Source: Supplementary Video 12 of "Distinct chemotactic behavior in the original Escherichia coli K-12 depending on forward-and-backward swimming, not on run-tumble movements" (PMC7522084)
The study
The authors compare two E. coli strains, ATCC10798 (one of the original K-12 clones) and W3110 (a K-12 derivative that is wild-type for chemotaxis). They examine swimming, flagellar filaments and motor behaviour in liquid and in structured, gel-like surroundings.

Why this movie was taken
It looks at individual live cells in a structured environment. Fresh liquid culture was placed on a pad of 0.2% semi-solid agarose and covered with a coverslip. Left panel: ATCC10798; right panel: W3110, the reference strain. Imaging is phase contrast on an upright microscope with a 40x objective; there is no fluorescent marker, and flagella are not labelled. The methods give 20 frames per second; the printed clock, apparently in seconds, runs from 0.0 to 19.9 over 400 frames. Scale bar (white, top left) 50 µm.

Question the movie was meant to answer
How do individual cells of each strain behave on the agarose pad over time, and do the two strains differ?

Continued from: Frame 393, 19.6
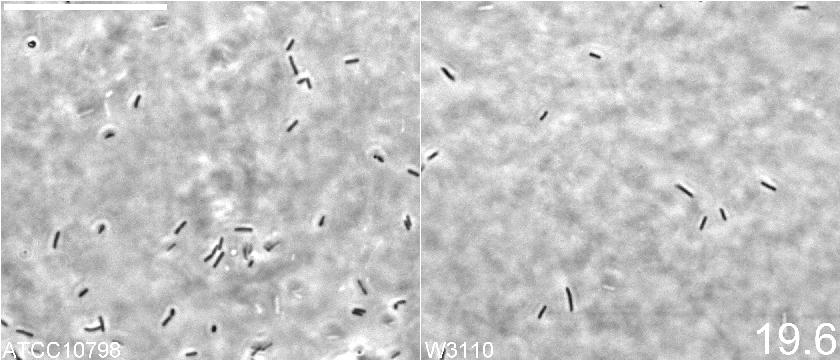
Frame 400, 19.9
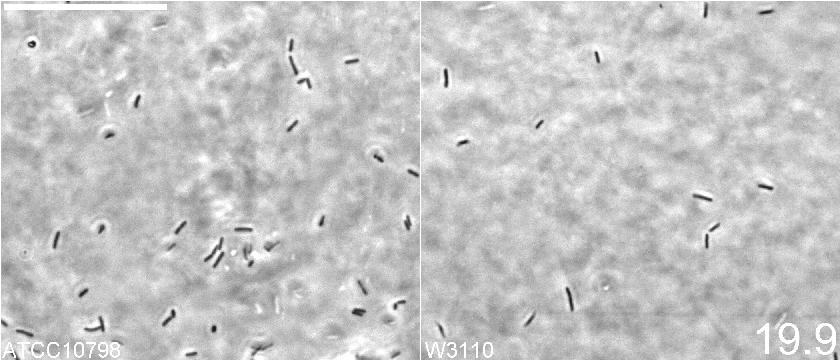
W3110 cells end the movie still combining thrust with rapid reorientation. At right, one short cell swings through roughly 110° in about 0.3 s while shifting only 4-5 µm, and its neighbour wags and moves about 5 µm until their poles nearly touch. The swing starts while a gap remains, favouring a motor switch, though flow could add to it. The rod above them advances about 6 µm while wagging, perhaps with a poorly aligned bundle. At top left, the long rod now turns back through about 45°, against its earlier sense, as a tethered cell would if its motor switched direction. Elsewhere, a cell runs inward from the left edge and another crosses the upper right the opposite way, both at about 30 µm/s. The cell beside the held long rod slides 4-5 µm away, so it too retained thrust.

One ATCC10798 rod near the top tilts by some 20-25°, but no cell runs. The strains therefore differ throughout in net swimming. Whether ATCC10798 has weak motors, impaired bundles or stuck cells cannot be settled from these bodies alone.

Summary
*E. coli* swims by turning helical flagella with proton-driven motors. In other work, counterclockwise rotation bundles the filaments for a run, and CheY-P-induced clockwise rotation loosens the bundle. Cells trapped in a hydrogel keep their bundles, reorient, and leave once the filaments unbundle and re-bundle (PMC6502825). W3110 fits this from the first seconds: cells run at about 20-35 µm/s, stop, swing within fractions of a second, and leave on new headings or back out the way they came. Oppositely directed runs (4.3, 14.5) rule out bulk drift. Being held is often temporary: a small rod beside the long rod pivots for seconds, shifts at 9.3-10.1 and swims clear by 12.8. Other cells move through focus, so they explore depth. That long rod stays held throughout. ATCC10798 cells keep almost the same positions from 0.0 to 19.9. About ten of some forty tip, fold or swing locally; the largest excursion, about 5 µm beside the bottom debris (5.4-7.3), is not a run.

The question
The strains differ clearly in net movement. W3110 detections moved faster than 10 µm/s about 37% of the time, against under 0.1% for ATCC10798. The authors' caption says that ATCC10798 cannot migrate once stuck, while W3110 escapes with 180° reversals; these two fields agree. Lack of thrust as a strain trait is unlikely, because ATCC10798 swims in liquid in the same study (Supplementary Video 1, median about 12 µm/s against 21 for W3110). Filament form is a better candidate: in Supplementary Video 3 an ATCC10798 filament has waves of about 1.0 µm, like the curly form, against about 2.1 µm in W3110. This movie shows no flagella, so the link to trapping is an inference. Adhesion remains possible, and one field per strain with unequal density cannot show how general the difference is.

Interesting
First, W3110 often reverses (about 0.3, 8.3, 9.2, 12.2, 16.1). Of 83 tracked turns between runs, about 30% were 150-180°, mostly with the body axis changing little, though a few may be identity swaps at overlaps. In liquid with ficoll (Supplementary Video 13), only 5 of 43 were. One cell shuttled along the same track between 8.2 and 11. I am confident of the reversals, less so of the mechanism: in swarms they usually accompany motor switching, but *cheY* mutants can also reverse (PMC7326100). Labelled filaments and a *cheY* mutant on this pad would test it.

Second, a long W3110 rod turns about two full circles around a point near one pole from about 15.9, pauses near 18.7, and turns back about 45° after 19.55. Tethering by a switching motor is plausible, but confined circling could look similar; confidence is moderate. High-speed tracking and filament labelling would distinguish them.

Third, some ATCC10798 cells move abruptly and then hold a pose. A pair near the bottom opens for about half a second and closes several times, and one rod folds at its middle. Sudden flips held for tenths of a second look more like motor activity than passive wobble, but confidence is low. Comparing them before and after the protonophore CCCP, and with a non-flagellated mutant, would tell.

